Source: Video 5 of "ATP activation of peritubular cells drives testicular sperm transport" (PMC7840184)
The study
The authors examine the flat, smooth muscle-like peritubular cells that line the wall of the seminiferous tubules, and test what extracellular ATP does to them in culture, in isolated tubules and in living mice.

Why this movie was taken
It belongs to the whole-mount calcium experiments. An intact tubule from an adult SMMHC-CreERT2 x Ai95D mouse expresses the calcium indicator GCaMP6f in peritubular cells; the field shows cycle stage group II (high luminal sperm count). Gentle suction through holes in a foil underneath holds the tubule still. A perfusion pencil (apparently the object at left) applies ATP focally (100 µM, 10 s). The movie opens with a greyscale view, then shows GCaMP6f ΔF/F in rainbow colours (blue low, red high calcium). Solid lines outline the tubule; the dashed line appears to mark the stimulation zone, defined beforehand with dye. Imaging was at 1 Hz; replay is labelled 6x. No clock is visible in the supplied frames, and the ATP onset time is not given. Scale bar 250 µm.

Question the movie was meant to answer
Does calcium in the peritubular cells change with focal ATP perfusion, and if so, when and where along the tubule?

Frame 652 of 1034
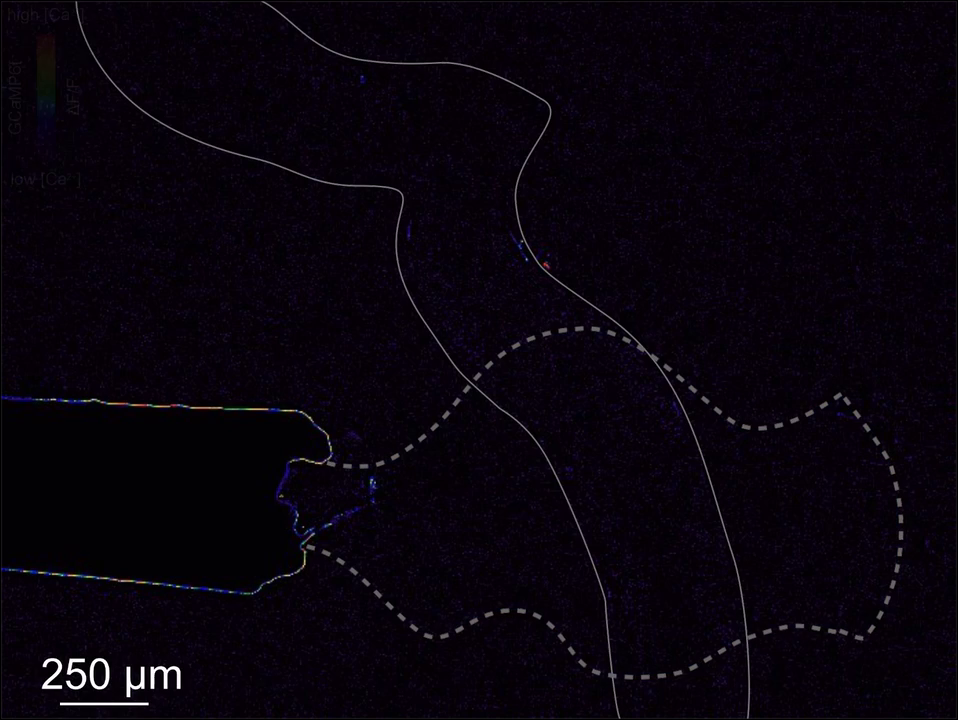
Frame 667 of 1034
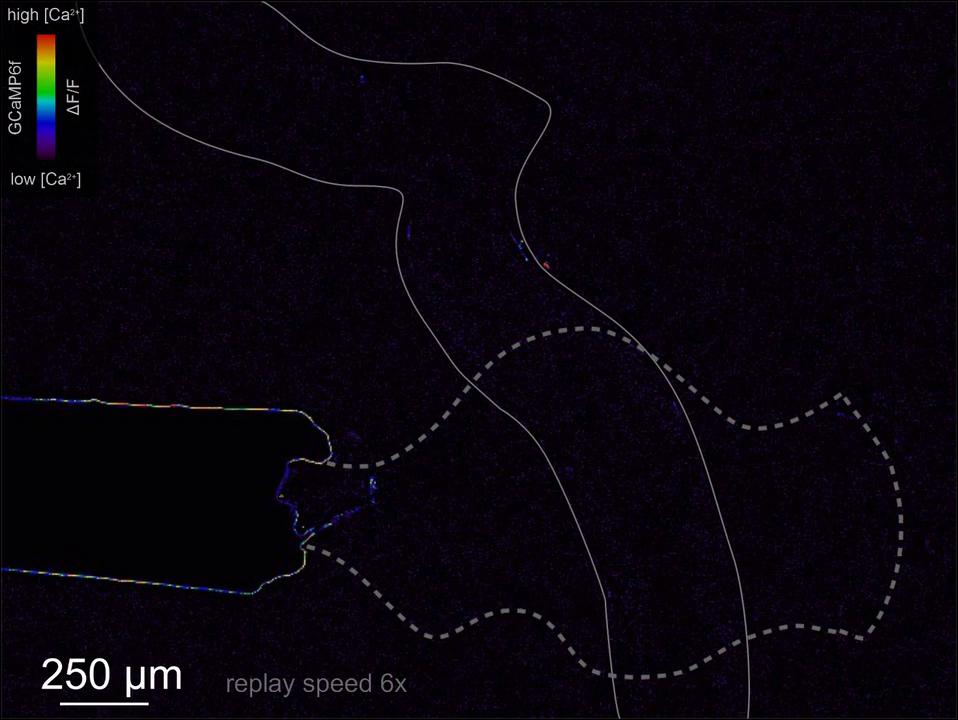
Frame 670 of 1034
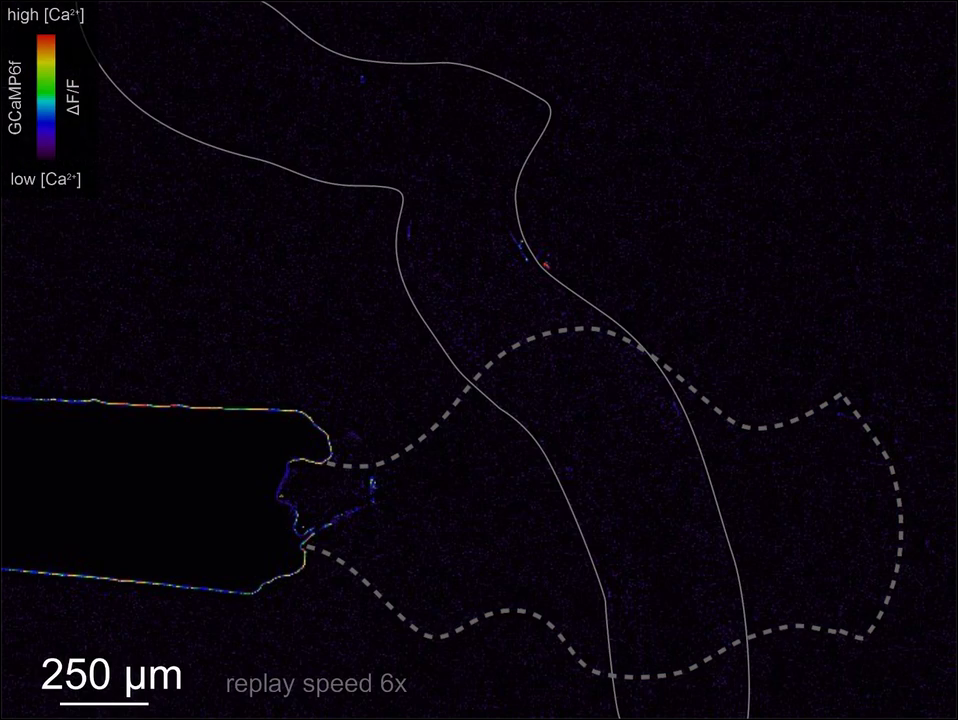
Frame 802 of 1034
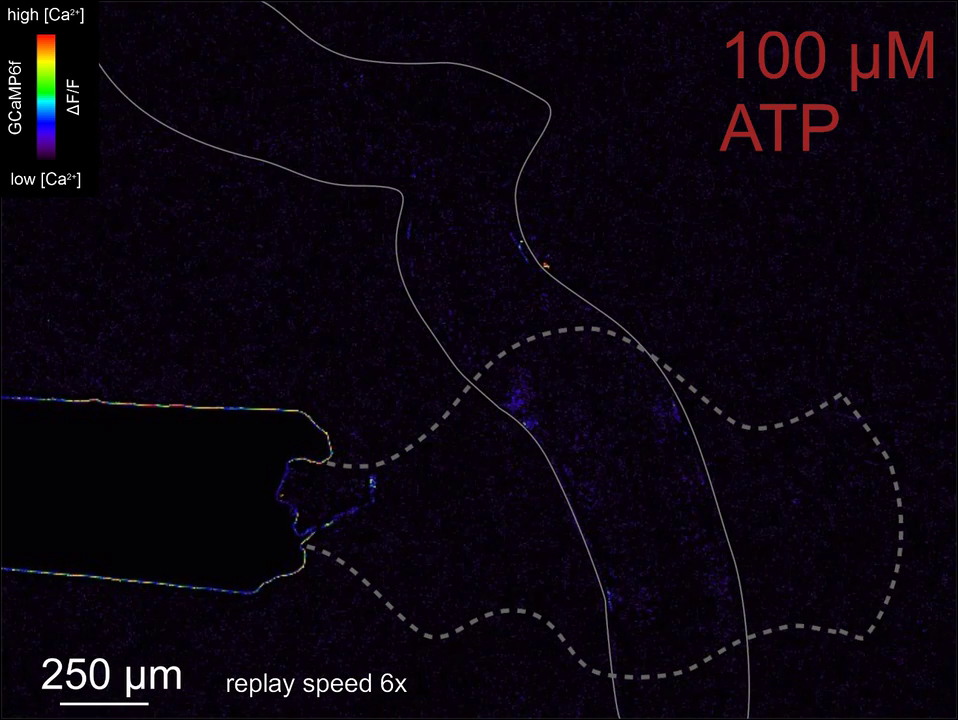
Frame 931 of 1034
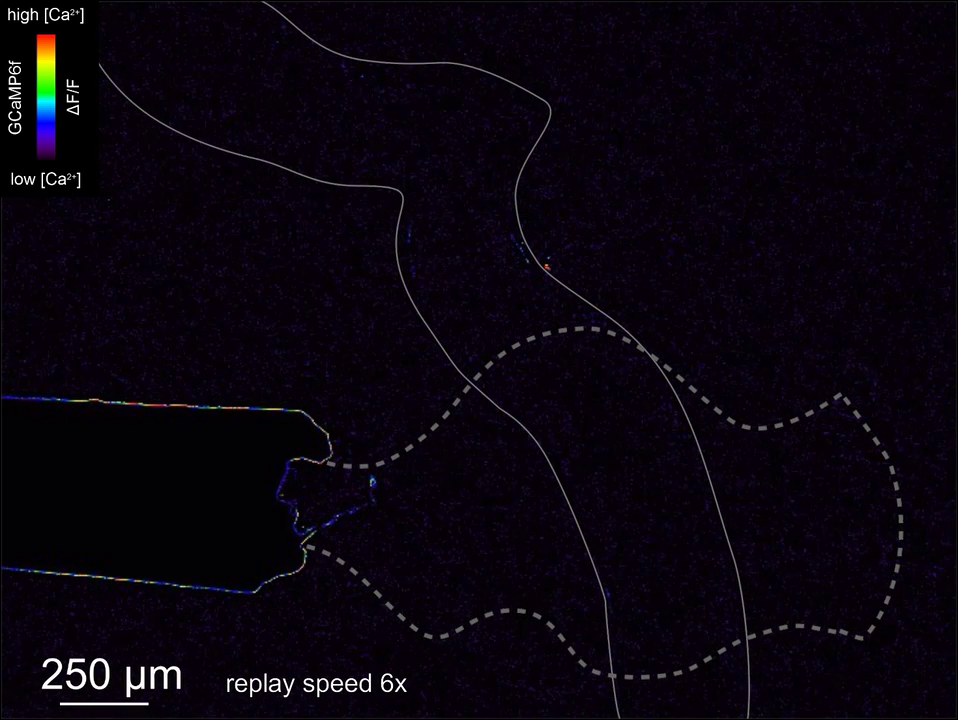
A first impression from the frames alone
Two-phase calcium response: a near-synchronous surge, then weaker asynchronous re-firing. Seen: patches rise on both flanks at about 785, peak near 791 and mostly fade by 802. Different patches then flash in turn; at 826 three faint patches lie on the far flank and one on the lower pencil-facing flank, some in stretches that had already fired. Established: in other smooth muscle, agonists often evoke an initial release followed by store-dependent oscillations. Inference: re-firing during one short pulse suggests store cycling through Gq-coupled receptors more than a single desensitising channel current. Patchy or pulsing ATP delivery could give the same picture. The background does not describe two phases.

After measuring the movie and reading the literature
Tubule wall patches flash repeatedly after one ATP pulse
In one filmed mouse sperm-producing tubule, a single ATP application made patches of the muscle-like wall light up with calcium almost together, and just under half of the responding sites (226 of 489) lit up again once or twice, usually more weakly, before going quiet.

What caused the later flashes is untested here: there is no dye record, no drug, no single-cell resolution, and my movement test inside the zone failed. What is seen, in one tubule given ATP once, is that the wall responds in two phases.

After undoing the colour map and reducing the movie to raw images, both flanks are silent to 783, rise in the same image and peak at 791-793. Activity falls about sevenfold, climbs again at 813 and breaks into patches until about 833. Many sites fire again: of 489 that fired, 226 did so at least twice and 263 only once, against 4 events in background and none later. Along the wall, 104 of 170 and 106 of 140 active positions have two or more well-separated peaks, most often four raw images apart.

The first reader's wording needs limits. The second phase is not wholly asynchronous: 64 of 106 far-flank second peaks coincide at 813. It is weaker on average (median about half), but some second flashes exceed the first. Signal at 803 is mostly not re-firing. 'Same patch' is shown; 'same cell' is not.

Store refilling and renewed release is the best fit, at about even odds. The overall ATP response is nearly lost when stores are emptied, shrinks in low external calcium and can be evoked by UTP. That does not test the later flashes, and influx-triggered release from the same stores remains possible. Uneven ATP delivery is the main rival: the coincident far-flank echo fits it, whereas the far flank going dark while an upper pencil-side patch is brightest argues against a zone-wide pulse, not against eddies. Movement is also open: the zone dims slightly before the response, although plotted contractions are slow.

None of the four other movies opened shows the effect clearly. In slice Video 2 only 1 of 6 sites has a separate second hump, and in vivo Video 8 is confounded.

The paper plots the outline: all three whole-mount traces in Fig 6C have a peak then shoulder, and some ROIs in Figs 2E and 3B-C have two peaks. A later study reports spontaneous, non-synchronous signals in these cells and largely IP3-dependent activity in the tubule; airway smooth muscle shows an initial rise then oscillations to agonist. What is left as new is a spatial account of a published shoulder, from one movie with an uncertain clock (ATP label 20 raw images against a stated 10 s at 1 Hz).

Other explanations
1. Uneven or pulsing ATP delivery (pencil flow against suction, local eddies), about 25%. FOR: far-flank echo at 813 (64 of 106 second peaks); ATP is invisible here and its timing label is unreliable. AGAINST: on the next raw image the far flank is dark while an upper pencil-side patch is at its brightest (Z 26), so a zone-wide pulse does not fit; local eddies still could. The deciding test, co-perfused dye, cannot be run on this movie.

2. Movement or focus change, about 15%. FOR: the zone mean dips slightly before the response (0.0201 to 0.0192), as a small shift or defocus could cause; the wall template correlation falls as low as 0.19 with shifts at the search limit; debris correlation is at most 0.39; dF/F is clipped, so darkening cannot be seen. AGAINST: contraction plotted in slices is one slow rise and fall over tens of seconds (Figs 3B, 4A-B), not one-image flashes; the pencil tip is still. Early and late maps correlate only 0.23-0.68, with best shifts in varying directions, so no single displacement explains them, but this is weak evidence.

3. Different cells taking turns or overlapping in depth, about 10%. FOR: patches are larger than single cells may be; 13-44% of the active area at 803-819 had not fired in the first surge. AGAINST: sites of about 11 px return to baseline and fire again. It affects the word 're-firing', not the two-phase shape.

4. Noise or repeated frames: excluded as the main cause (4 background events, 0 later; frame holds mapped).

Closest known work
PMC7840184 (source, opened, passages and figures): plots the population peak-and-shoulder and two-peaked ROIs. Left as new: where in the wall the later activity sits and how many sites repeat (226 of 489, one tubule).

PMC13399359 (opened, passages; PLoS Biol 2026): nearest other paper. Peritubular cells show fast, spontaneous, non-synchronous signals with some periodicity; spontaneous tubule activity is abolished by SERCA block and largely IP3-dependent. Same cells and a likely mechanism; differs in being spontaneous, with no ATP-evoked two-phase response in the passages read.

PMC1459146 (opened, passages): airway smooth muscle in mouse lung slices shows an initial rise then oscillations to methacholine, and says ATP induces oscillations too. Same general pattern, other muscle.

PMC5780482 (search hit, not opened): ATP in human peritubular cells.

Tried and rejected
Noise, codec or duplicated frames: rejected with frame-hold mapping and background/post-window controls. Zone-wide ATP pulsing: disfavoured because the flanks diverge; local eddies open. Movement: template tracking inside the zone failed and the absence of negative pixels is uninformative because dF/F is clipped, so movement is not excluded. Dye test in Video 8: many apparent double events lie over dye, pipette or moving tissue, so not used. Video 4 holds no calcium signal. Not run: shuffle test of early/late overlap; quantification of Video 3.

